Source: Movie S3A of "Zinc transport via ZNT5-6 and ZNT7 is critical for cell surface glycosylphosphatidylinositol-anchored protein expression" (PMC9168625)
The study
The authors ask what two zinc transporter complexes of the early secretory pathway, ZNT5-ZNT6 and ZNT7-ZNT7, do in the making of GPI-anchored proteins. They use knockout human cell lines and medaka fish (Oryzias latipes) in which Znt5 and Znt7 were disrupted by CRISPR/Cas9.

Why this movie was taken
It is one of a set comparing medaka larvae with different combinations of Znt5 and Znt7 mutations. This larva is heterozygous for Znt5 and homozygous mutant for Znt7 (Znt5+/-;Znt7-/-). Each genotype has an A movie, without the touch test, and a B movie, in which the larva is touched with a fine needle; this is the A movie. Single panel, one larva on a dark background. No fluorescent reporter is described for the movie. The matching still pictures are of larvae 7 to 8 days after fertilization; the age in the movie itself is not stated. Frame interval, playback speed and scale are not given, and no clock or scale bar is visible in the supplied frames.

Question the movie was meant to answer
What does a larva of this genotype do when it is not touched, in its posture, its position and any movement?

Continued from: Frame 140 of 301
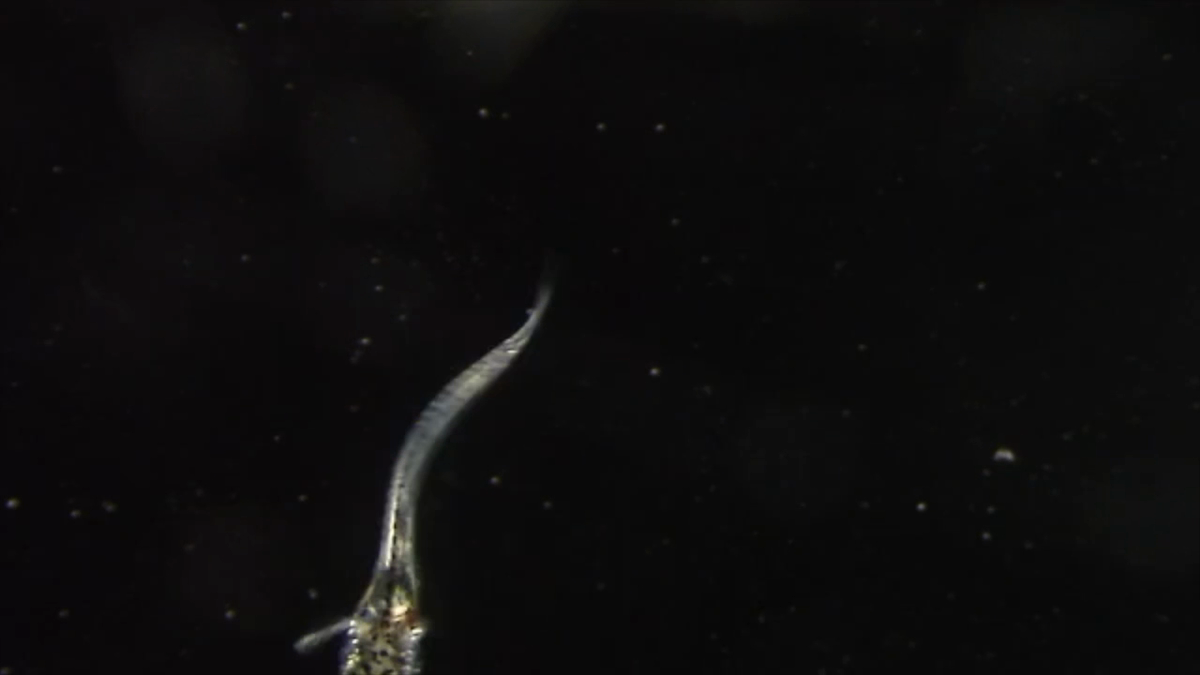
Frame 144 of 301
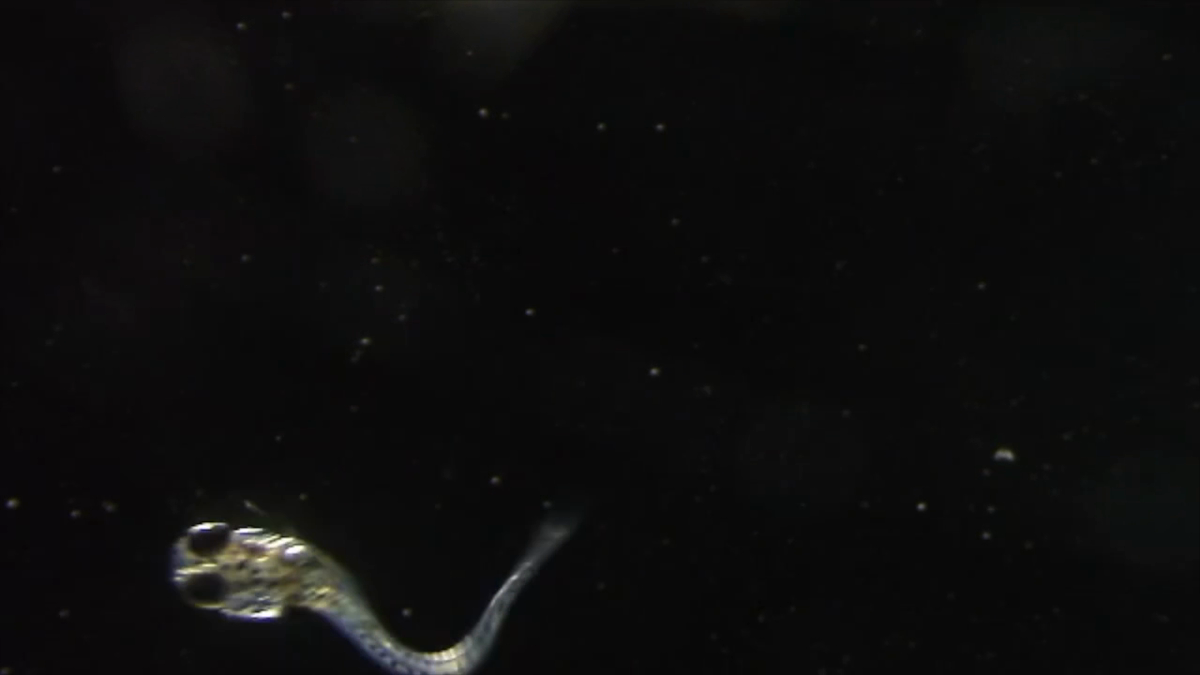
The larva carries its right turn much further, swinging its head roughly another 80 to 90 degrees in four frames and doubling its tail into a deep bend. Strong fast-muscle recruitment on the right probably makes this bend: the middle and rear body are sharply concave toward the right flank, and myotome-like bands stand out where the bend is tightest. The front trunk curves weakly the other way, as expected if left-side motor neurons are already firing nearer the head while right-side activity lingers behind. The curvature at mid-body has reversed since the last note, consistent with continuing left-right alternation, though a passing half-beat could be missed.

The trunk at the level of the fins shifts by only about a fifth of a body length, so this is still mostly rotation, with some translation. A faint strand beside the right flank may be its pectoral fin, held out. Both eyes still face up, so the larva stays upright through an untouched, vigorous manoeuvre without ZNT7.

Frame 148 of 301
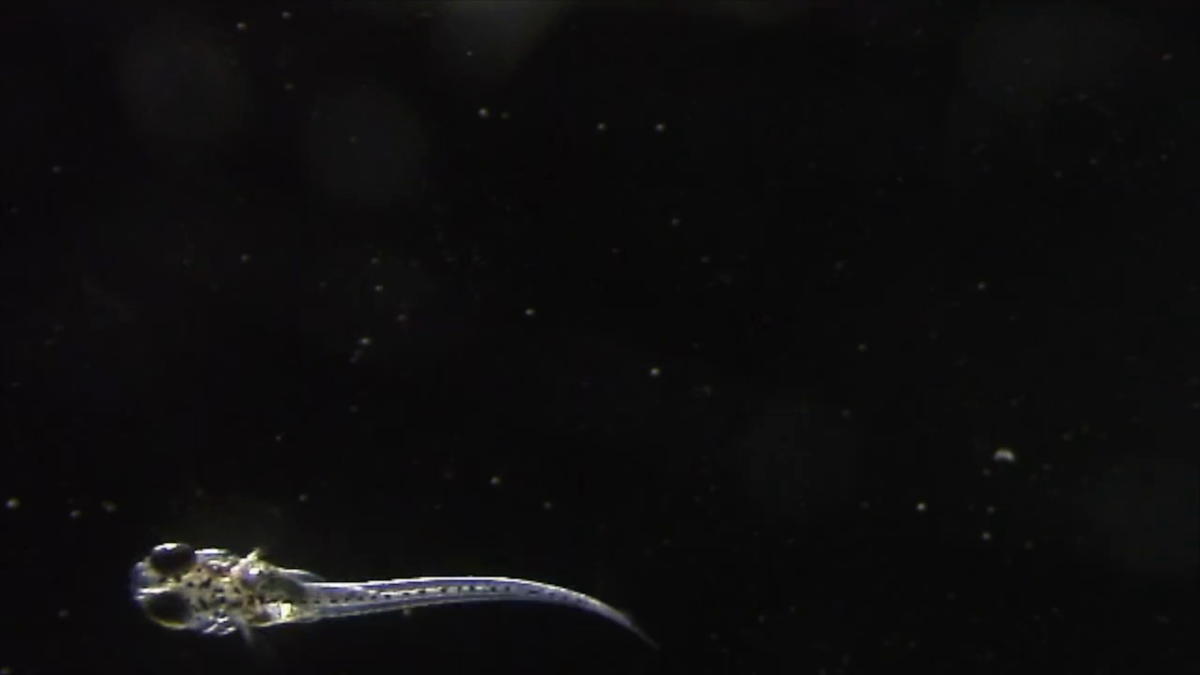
The larva ends its right turn by unfolding the deep bend, with its tail sweeping across to the other side. The middle and rear body, just now concave toward the right flank, are nearly straight, and only the last part of the tail curves, now toward the left. This is the outcome expected if the left-side motor activity I inferred near the head has travelled tailward as the right side fell silent, although elastic recoil probably helped and a half-beat could have been missed.

Heading barely changes and the head advances less than a tenth of a body length, so the stroke mainly stops the rotation and realigns the trunk rather than launching a swim.

The faint strand beside the right flank has gone while the specks stay put, which supports its being the pectoral fin; short projections on both flanks now suggest partly spread fins, perhaps braking or steadying. The dorsal melanophores again form a central row, so the tail's twist has eased and the larva remains upright.

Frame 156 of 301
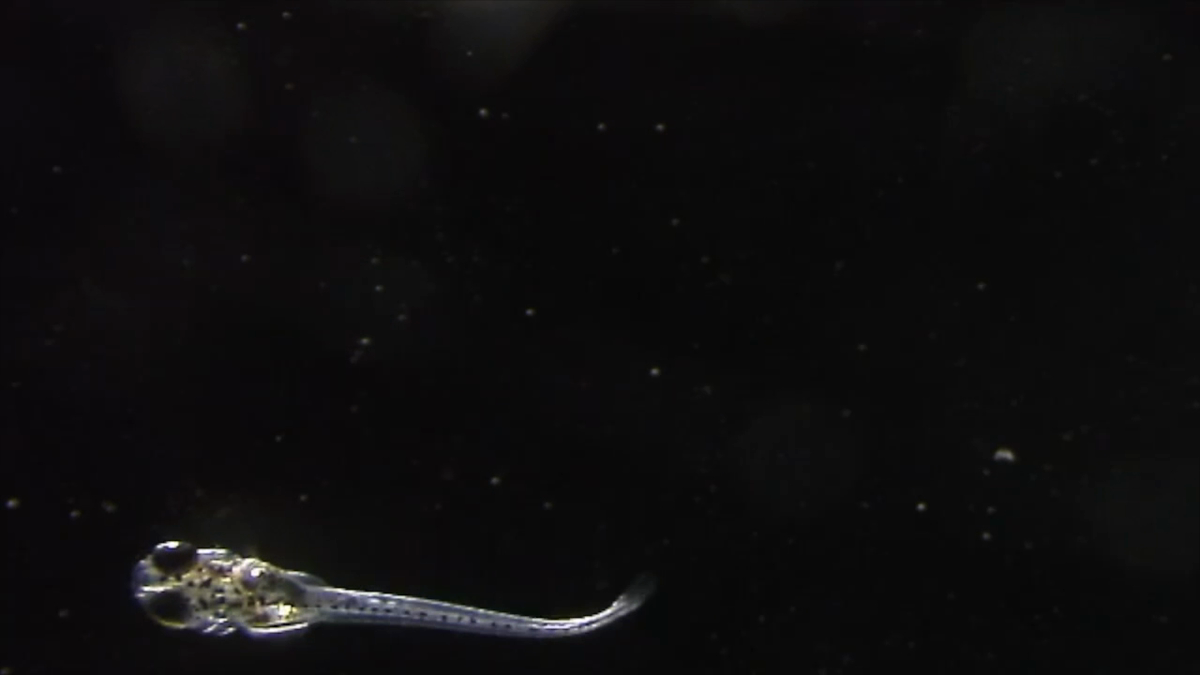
The larva keeps beating its tail after the turn, but without moving forward. The rear tail, just now curved toward the left flank, swings across to the right, and its hook then deepens while the middle of the tail shifts left. Right-side motor neurons near the tail have probably taken over as the left side fell silent. The reversal supports continuing left-right alternation, though recoil may add to it and beats could have been missed. The blurred tail tip suggests it is still moving.

The head and eyes hardly move, so the beat yields little thrust or rotation, probably because bending is confined to the rear. The pectoral fins are still beating: midway the left one reaches forward beside the gill cover while the right stands faintly out, and then both fold back along the flanks. That forward sweep could have cancelled some of the tail's thrust.

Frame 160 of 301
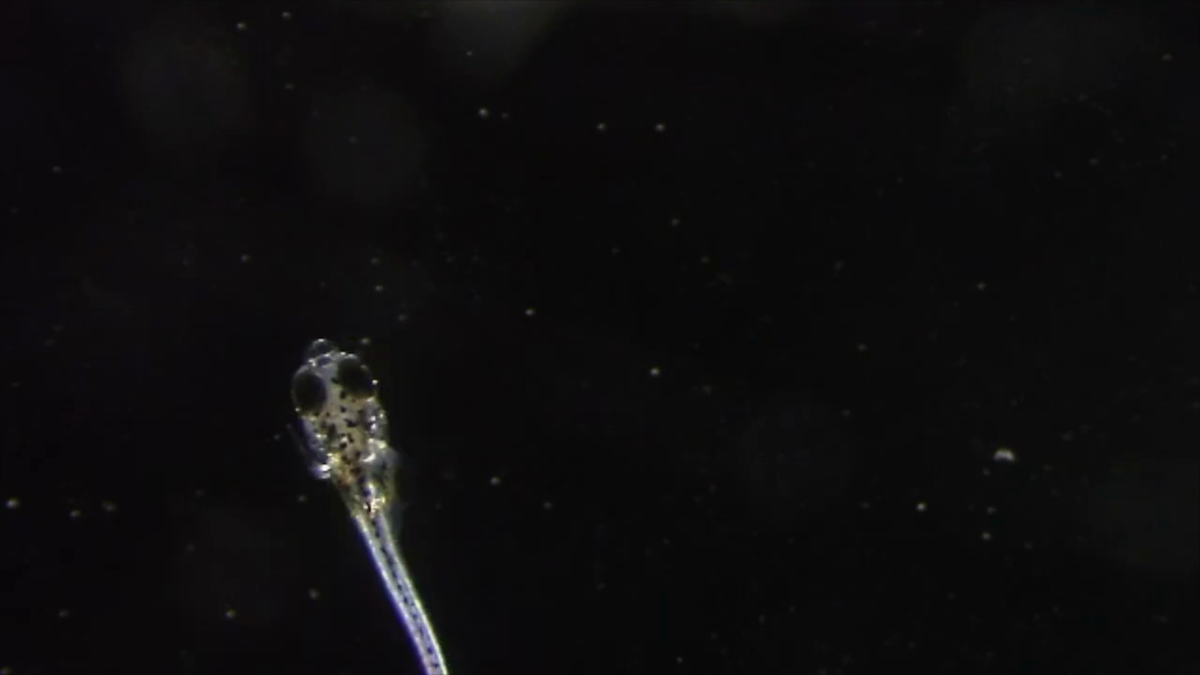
The larva turns sharply right again, still untouched. Its heading swings roughly 70 degrees toward the flank where the rear tail was hooked. I read that hook as a weak beat after the last turn, but it now looks more like early recruitment for this one, as with the slight rear-tail bend before the earlier right turn. Right-side motor neurons probably contracted fast myotomes, and left-side firing or elastic recoil then unbent the trunk, which is already nearly straight. The bends between were not sampled.

The head sweeps about half a body length but the back of the trunk moves only about a fifth, so rotation dominates with some advance. The rear tail is out of view, so whether a propulsive stroke follows is unknown.

The left pectoral fin appears as a faint strand angled outward and forward, and the right as a short, faint wedge at its base. They have reopened, perhaps to slow the rotation. A thin translucent fold farther back along the right flank is probably body wall or fin fold rather than the pectoral fin. Paired eyes and the central melanophore row show the back still uppermost.

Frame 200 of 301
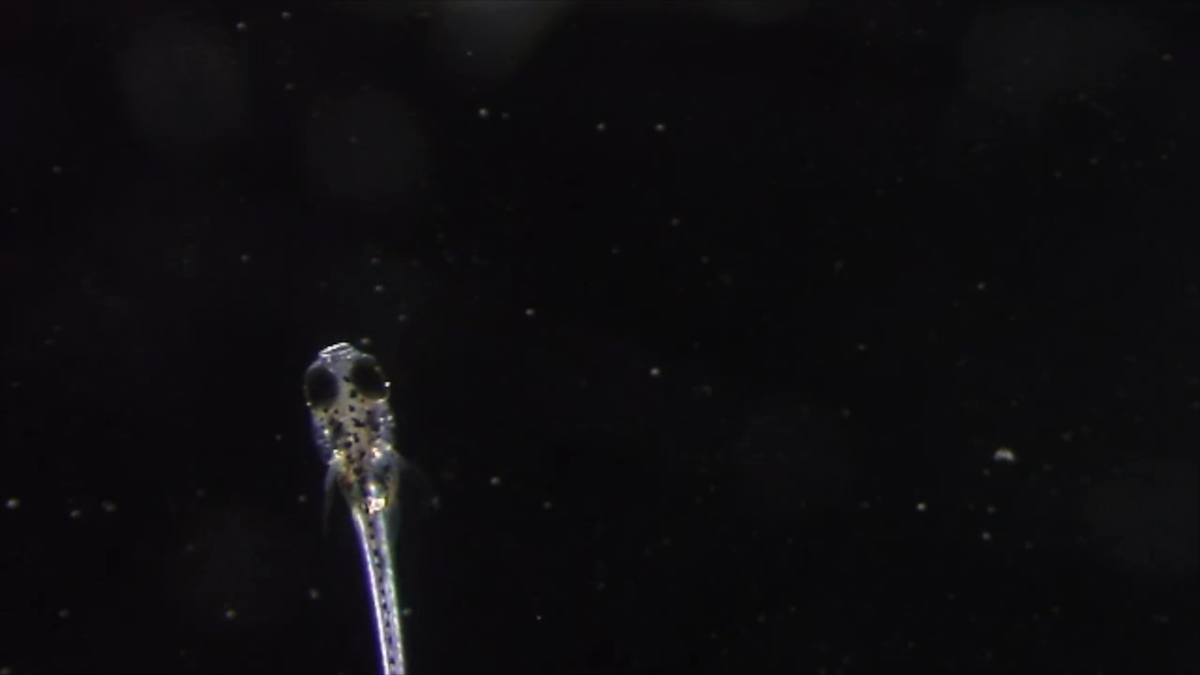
The larva stops after its right turn without launching a swim, then rests upright with its fins almost still. The front of the tail swings nearly into line with the trunk, the heading overshoots by about 13 degrees to the right and settles back a few, and the head scarcely advances. Any last beat at the tail end, which is out of view, therefore gave little net propulsion. While the axis settles, the right pectoral fin swings out and forward, then both fins spread from the flanks, probably damping the remaining rotation.

Both fins then trail half-spread, the right one opening slightly further before it too holds still, with trunk and head fixed. Fin motor neurons have probably fallen quiet or hold a low, steady tone, although quick beats between pictures could be missed. The paired eyes still face up, so continuous fin beating seems unnecessary for this posture; buoyancy or contact with the dish floor may support the fish. Quiet following a turn fits intermittent, untouched activity in this ZNT7-deficient larva.

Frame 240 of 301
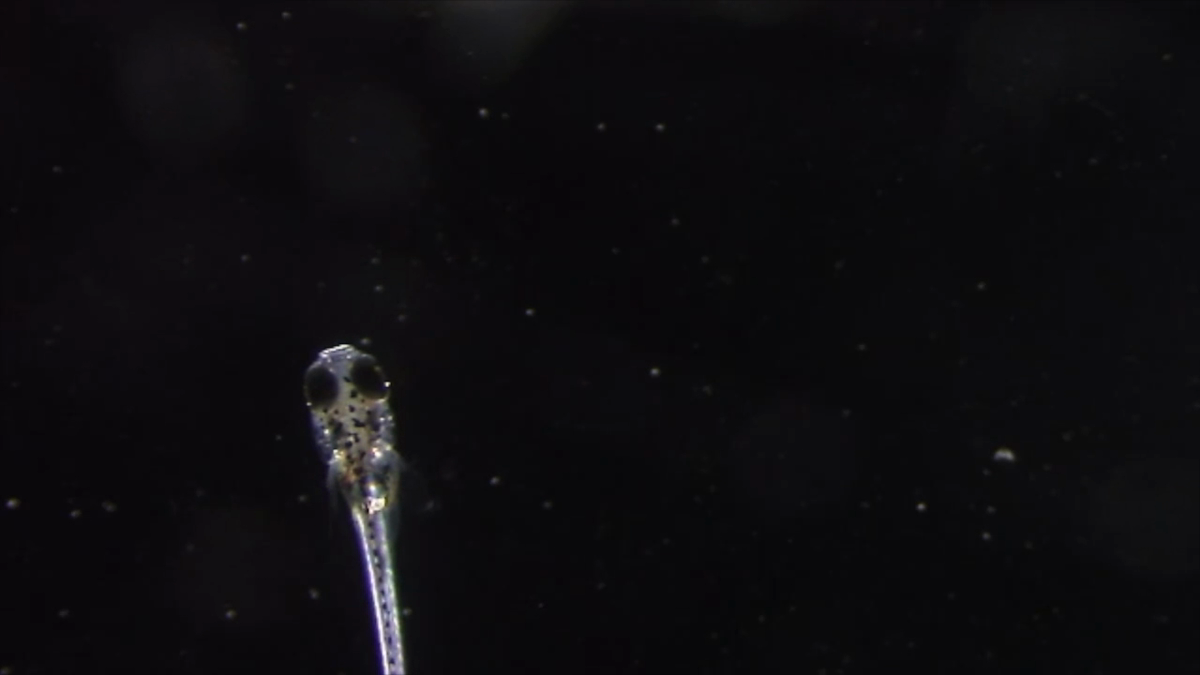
The larva extends its rest, with axial muscle quiet throughout and the pectoral fins quiet for most of the interval. Head, trunk and visible tail keep their position and heading, and the fins hold a half-spread pose. A tiny particle beside the right fin drifts slowly and smoothly, as it would in undisturbed water, which supports real stillness of that fin.

From about frame 232 both fins draw slightly closer to the flanks, and the particle jumps inward and then stays unsteady while other specks do not move. The fin motor neurons are therefore probably becoming active again while the axial circuit stays silent, though one small shift cannot show a beat.

The unstimulated swimming circuit has probably lost descending drive rather than failed, since this larva turned vigorously just before, though fatigue is possible. The back stays uppermost while the fins are still, which fits passive support from buoyancy or the dish floor. This pause alone is not evidence of a defect from ZNT7 loss.

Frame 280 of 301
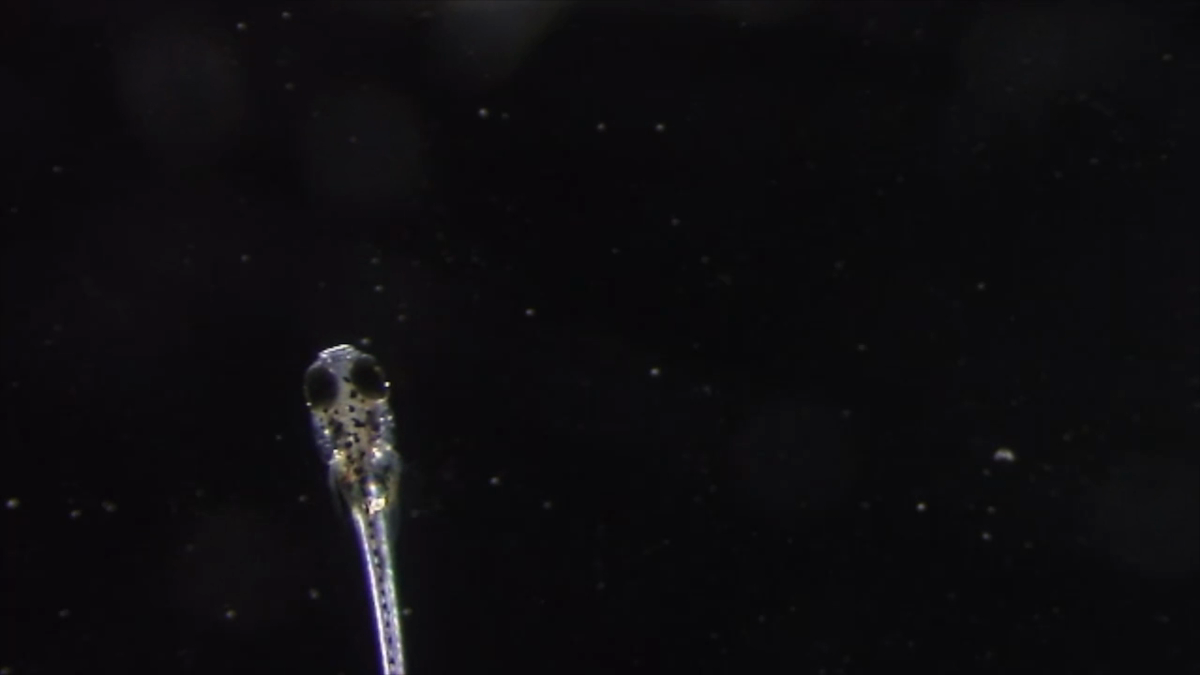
The larva stays in place with its axial swimming circuit silent, but its right pectoral fin is beating again with a small stroke. Head, trunk and visible tail keep the same position and heading, and no bend appears. From about frame 248 the thin right fin folds toward the flank and reopens at every other picture, and a particle at its edge is drawn in and returned in step with it, by up to 2 to 3% of body length, while other specks stay still. The true rate may be higher than this sampling shows. The left fin lies closer to the flank than before, and whether it beats too is not clear.

The return of fin activity I suggested in the last note is therefore supported. Fin motor neurons are probably driving rhythmic abduction and adduction without the trunk, as in the hovering at the start but with a smaller stroke. Such beating could renew water along the skin or trim position; opercular pumping could also move the particle, but would not by itself fold the fin.

Descending drive for swimming thus remains off while fin rhythm resumes, so this is quiet hovering rather than complete inactivity. It says little about ZNT7 loss without comparison larvae.

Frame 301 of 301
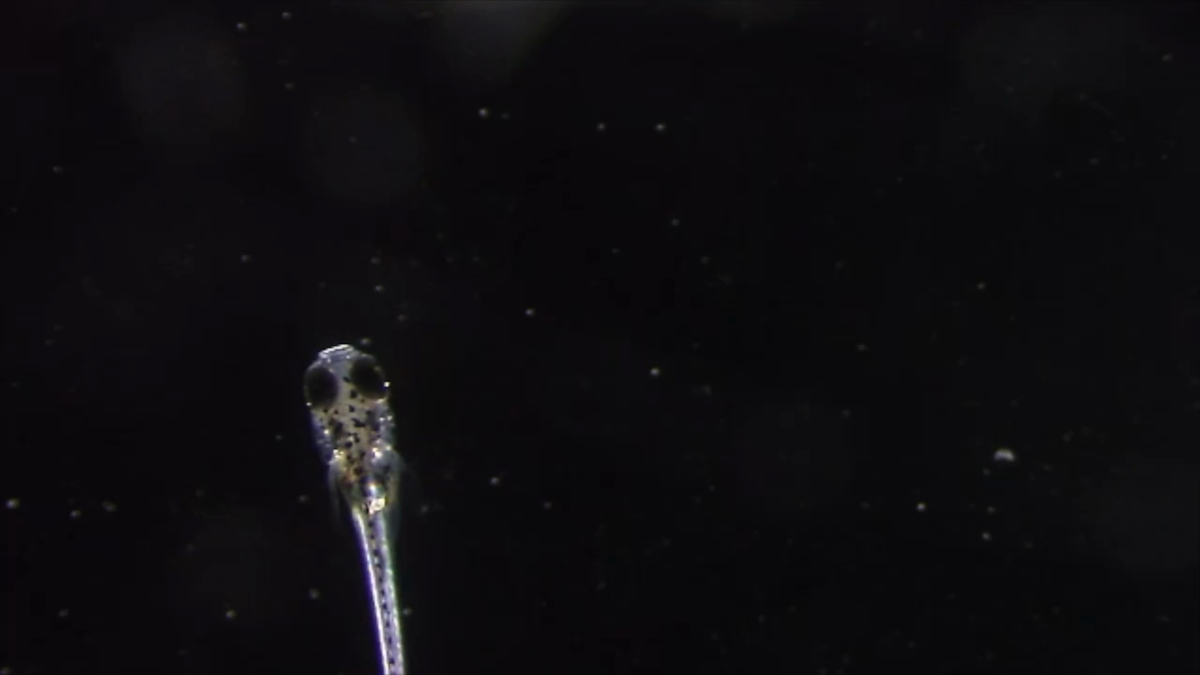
The larva ends the movie in place, still moving its pectoral fins slightly while its axial circuit stays quiet. The right fin stands farther from the flank than at frame 280, but that moment caught it folded, so the difference is mostly a different phase of its small beat rather than a lasting reset. The particle at its edge keeps shifting in and out, though by less than before, while other specks stay fixed. The left fin opens a little too. Fin motor neurons are therefore probably still firing rhythmically at low amplitude; gentle water movement alone is less likely, since it would carry other loose particles.

Head, trunk and visible tail keep their place and heading, and the paired eyes still face up. Across this movie, the untouched larva stays upright, beats its fins, turns both ways, swims briefly and then pauses with fins still or beating gently. One intact Znt5 copy is therefore compatible with these behaviours without ZNT7, but one larva cannot show that they are fully normal or that this copy sustains them.

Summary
Fish movement combines spinal circuits that bend the trunk through left-right myotomes, hindbrain commands that start turns, and pectoral fins that trim position. This larva uses axis and fins separately. It hovers upright with a straight trunk on fins that beat rhythmically and roughly in opposition (frames 1-72), then holds a gentle left tail bend (76-88). By frame 92 it has thrown a deep C to its left. It unbends (96), surges forward more than a third of a body length (100) and slows as the tail reverses (104). After fin-driven hovering, during which the tail swings slowly to the right (108-120), it turns again to the left (by 124), then to the right (140-148). Tail beating yields little progress (156) before another right turn (160). It then settles. The trunk stays still from about 172 to the end; the fins are nearly still from about 196 to 230, and the right one then resumes a small rhythmic beat (about 248-301).

ZNT5-ZNT6 and ZNT7 are known to supply zinc to early secretory enzymes. Without ZNT7, the remaining Znt5 copy probably maintains some supply, but zinc and enzyme activity are not visible here.

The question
Untouched, this larva keeps its back up throughout, beats its pectoral fins, turns to both sides, swims briefly, and then pauses. Frames 1 and 40 show posture and fin activity, 92 the strong left bend, 100 the forward swim, 140-160 the right turns, and 200-301 the pause. Its position changes by turning and short advances, with no sign of drift.

The companion untouched movies put this in context. The wild-type larva and the Znt5+/-;Znt7+/- larva also hover on their fins and then turn and swim; the Znt5-/-;Znt7+/- larva shows its side to the camera and does not bend its trunk or tail. So this larva resembles the moving ones, which fits one Znt5 copy being enough for posture and swimming. There is one larva per movie, however. Part of this one leaves view, a new picture appears only every fourth frame so beats are missed, and speed and scale are unknown. It cannot show whether the behaviour is quantitatively normal or depends on the remaining Znt5 copy.

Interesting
1. A bend of the rear tail precedes three of the four turns on the same side (76-92, 136-140, 152-160), though the second left turn followed a slow opposite bend (108-124). It could be early motor recruitment or leftover posture. Confidence is low to moderate. High-speed video of many turns, with muscle recordings or calcium imaging, would test it.

2. The larva stays upright while its fins are nearly still (about 196-230), and the fins later beat gently without the trunk. Buoyancy or floor contact may hold posture, so fin beating may serve respiration or steering instead, as proposed for respiration in larval zebrafish [PMC4097112]. Confidence is moderate in the stillness and in the later beat, low in their cause. Side-view filming, swim-bladder imaging and altered oxygen would help.

3. Most tail activity rotates the body, only the surge near frame 100 gives substantial forward travel, and the trunk is quiet for the last 40% of the movie. Medaka larvae are described as swimming continuously with only short breaks [PMC12237402], and the Znt5+/-;Znt7+/- larva's trunk moves in about twice as many pictures; yet the wild-type larva also pauses in view. This could be individual or exploratory variation, or reduced drive or thrust. Confidence is moderate in the pattern, very low in any link to ZNT7. Blinded, calibrated tracking of wild-type siblings and all genotypes, plus Znt7 rescue, would test it.

